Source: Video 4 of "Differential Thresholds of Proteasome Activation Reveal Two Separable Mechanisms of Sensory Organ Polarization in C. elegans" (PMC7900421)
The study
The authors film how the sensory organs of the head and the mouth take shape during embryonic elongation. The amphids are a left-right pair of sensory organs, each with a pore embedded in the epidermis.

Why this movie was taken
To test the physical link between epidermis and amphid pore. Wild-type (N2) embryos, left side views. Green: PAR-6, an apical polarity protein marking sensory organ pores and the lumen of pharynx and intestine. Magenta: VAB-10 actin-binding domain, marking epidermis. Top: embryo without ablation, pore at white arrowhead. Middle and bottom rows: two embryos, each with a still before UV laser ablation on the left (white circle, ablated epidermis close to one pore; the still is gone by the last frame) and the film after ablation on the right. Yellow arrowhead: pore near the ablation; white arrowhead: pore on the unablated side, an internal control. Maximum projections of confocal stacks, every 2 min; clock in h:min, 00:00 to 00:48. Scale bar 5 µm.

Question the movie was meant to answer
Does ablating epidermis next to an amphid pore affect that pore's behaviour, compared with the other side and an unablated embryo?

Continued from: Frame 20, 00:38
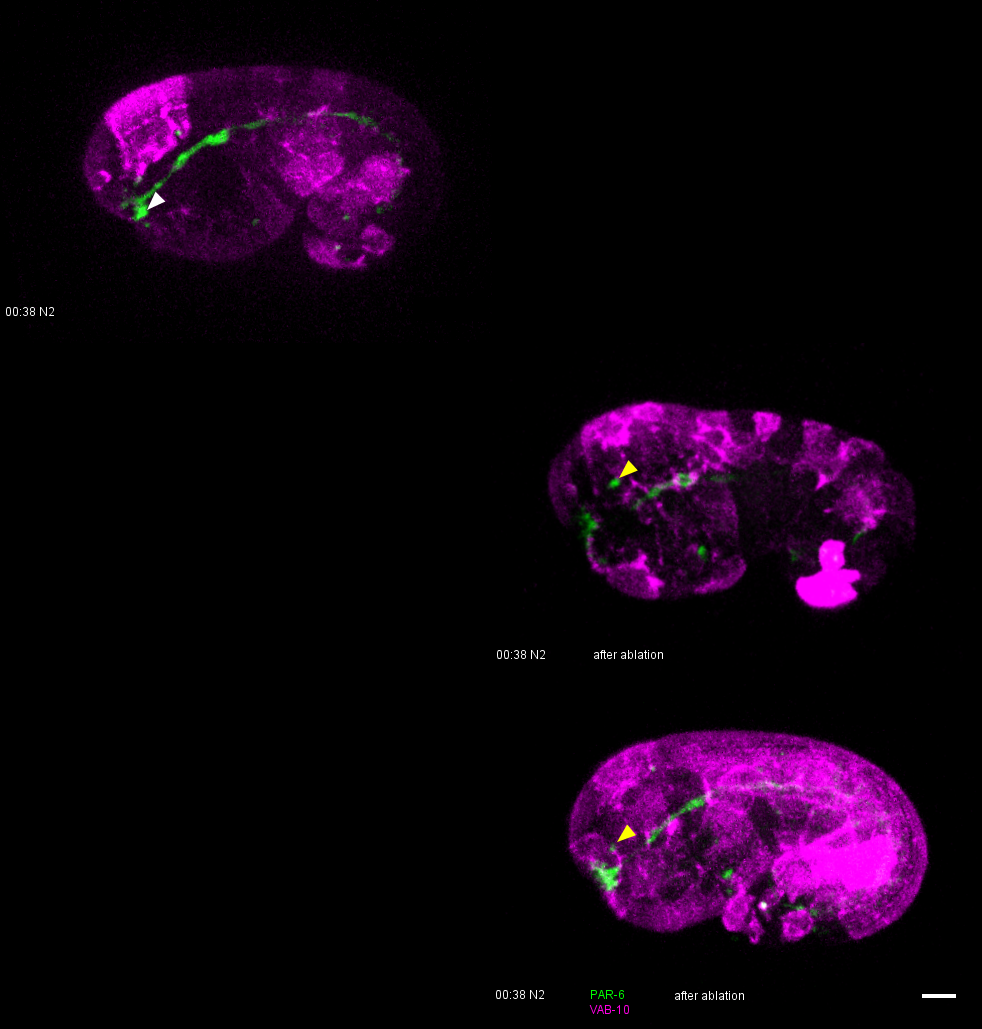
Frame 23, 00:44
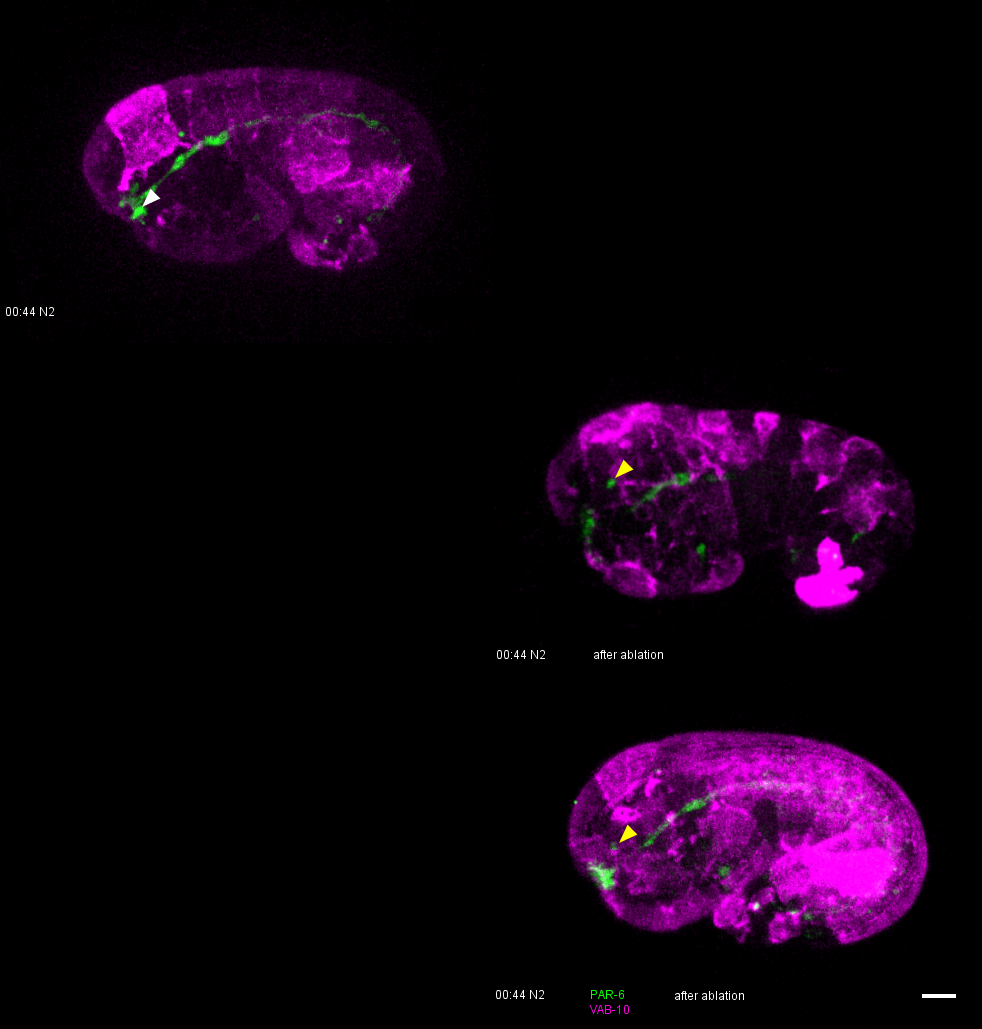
The bottom embryo's dorsal head epidermis comes closest to its wound now, but the pore does not follow. The bright VAB-10 sheet has been edging ventrally since early in the film, and its lower border moves about 2 µm further between 00:38 and 00:44, ending in a bright, irregular patch that still lies a few micrometres short of the faint pore. This could be surviving epidermis sending protrusions over the damaged area, or a blebbing injured cell. The pore holds still throughout, so this brighter tissue exerts no visible pull on it. That fits transport needing local contact, but other, dimmer cells around the pore cannot be judged.

The middle embryo's wound-side pore also stays behind and keeps compact, though dimmer, PAR-6, so stalling does not require loss of pore polarity. Its pharyngeal PAR-6 still ends well short of the anterior row, whereas the bottom embryo's strand to the mouth has become very faint and broken.

In the unablated embryo, the border of the bright epidermal cells smooths and their anterior tip closes in on the PAR-6 patch, while the pore stays in place. Its nose VAB-10 ring has disappeared, so it was transient.

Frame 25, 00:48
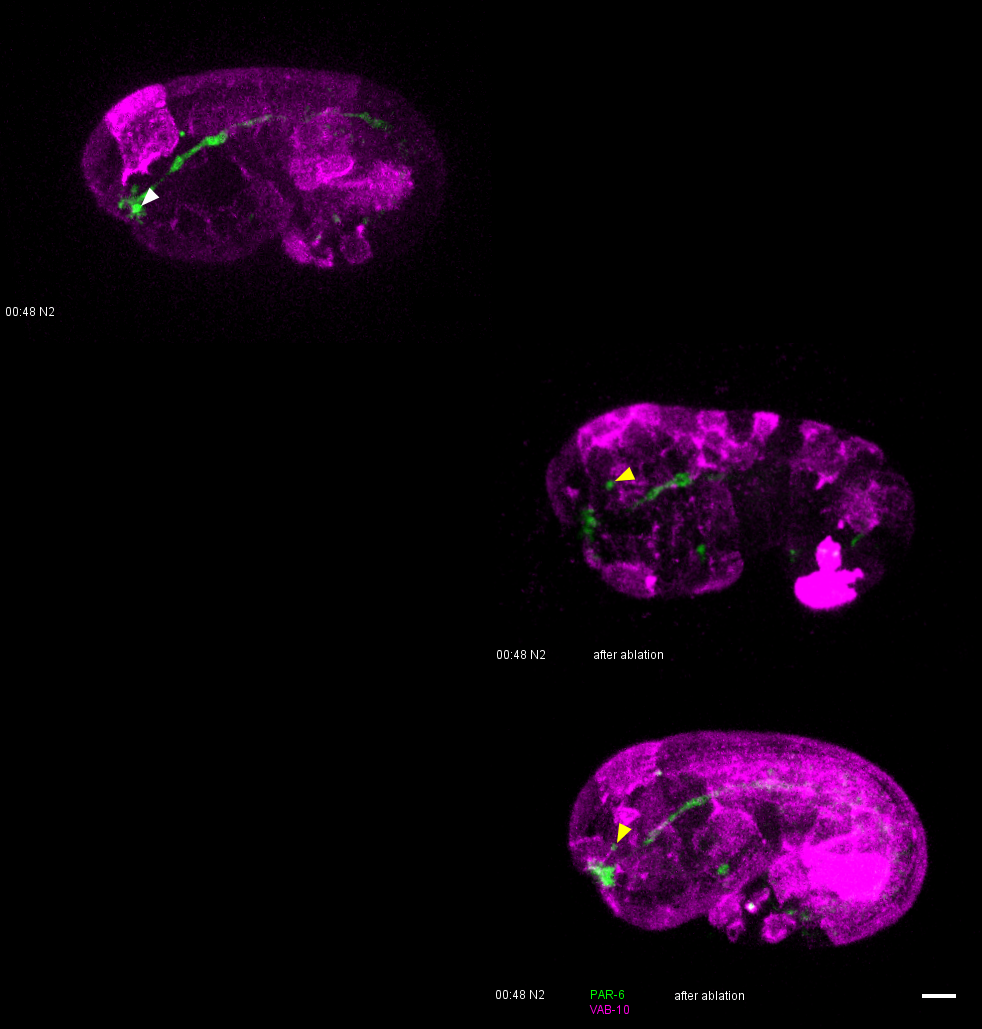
The final four minutes leave both wound-side pores stranded: the middle one sits about 6 µm from the centre of its anterior PAR-6 row and the bottom one about 4 µm from that of its cluster, with neither gaining ground. The middle pore is the stronger case, because it keeps compact PAR-6, though dimmer than at the start, while its surroundings reorganize, and its control pore has crept about 1.6 µm further forward than it has. In the unablated embryo the pore stays within the mouth patch beneath continuous epidermis, so its transport is finished.

In the bottom embryo, the dorsal sheet extends ragged VAB-10 projections, while the bright patch below it stays in place and briefly looks ring-like, so it may be a damaged cell rather than an advancing edge. A faint VAB-10 line runs from pore to cluster at 00:48. It resembles short lines seen there earlier and could be a cell edge or a residual tether.

Together, the movies support adjacent epidermis being needed to bring the pore all the way to the mouth, probably through physical attachment. The bottom pore's long partial journey shows that the ablation there did not remove all transport. Two embryos cannot exclude direct damage to glia or dendrite tips, and tension was not measured.

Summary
Amphid dendrite tips and their glia form a PAR-6-marked pore that comes to sit beside the other sensory endings at the nose. In earlier work, the tips attach to the leading edge of the spreading head epidermis (hyp5) and are carried forward with it (PMC6400498). In the unablated embryo, the pore moves about 5 µm forward and ventrally at the faint VAB-10 boundary between covered and bare head. It touches the anterior row at 00:20 and is absorbed into one compact PAR-6 patch by 00:32, as the last bare head is covered. A PAR-6 strand links pharynx to mouth by 00:36.

After ablation, the anterior endings still draw together. The bottom control pore merges with them by 00:26; the middle one stays dim but distinct at the ventral end of its row. The middle wound-side pore keeps compact PAR-6, though it dims, and stays put, ending about 6 µm from its row's centre. The bottom embryo's faint pore covers roughly 5 µm from 00:00 to 00:48, as far as the unablated one, yet stops about 4 µm short of the cluster's centre, nearly stationary after 00:32.

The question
Yes, but the movie answers it partly. Both pores beside ablated epidermis fail to reach the nose, while the unablated embryo's pore does (00:00, 00:26, 00:48). The middle embryo is the clearest case: VAB-10 at its target drops sharply and its pore hardly shifts relative to the nose. In the bottom embryo, arrival fails but movement does not; VAB-10 at its target barely changed, and its pore is faint. The control pores began near the anterior row, so they show arrival rather than a long journey. Local epidermis therefore seems needed for complete transport, probably through attachment. With two embryos, direct laser damage to glia or dendrites remains possible, and force was not measured.

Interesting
The bottom embryo's pore travels far before stalling. Incomplete ablation, surviving attachments, or deformation of the head could carry it part-way. My confidence is moderate, given its faintness and possible embryo rotation. Tracking it against labelled glia and neuronal nuclei, with graded ablations, would separate these.

The conspicuous bright dorsal cells are not the leading edge. Weakly labelled epidermis already reaches the unablated pore at 00:00, and another of the paper's movies shows this same embryo with the authors' epiboly line drawn through the pore. Pore arrival and head closure coincide, which fits towing by that edge, though I cannot tell which side pulls. Labelling hyp5, then cutting its junction with the pore and measuring recoil at several stages, would test it.

The pharynx-to-mouth PAR-6 link forms at 00:14 in the bottom embryo, 00:36 in the unablated one and not by 00:48 in the middle one. Head coverage by VAB-10 finishes in the same order, so staging probably explains much of this. Foregut connection evidently does not need both amphid pores in place. Confidence is moderate, because the bottom strand is thin and fades after 00:38. Stage-matched ablations with an arcade-cell marker and longer filming would help.

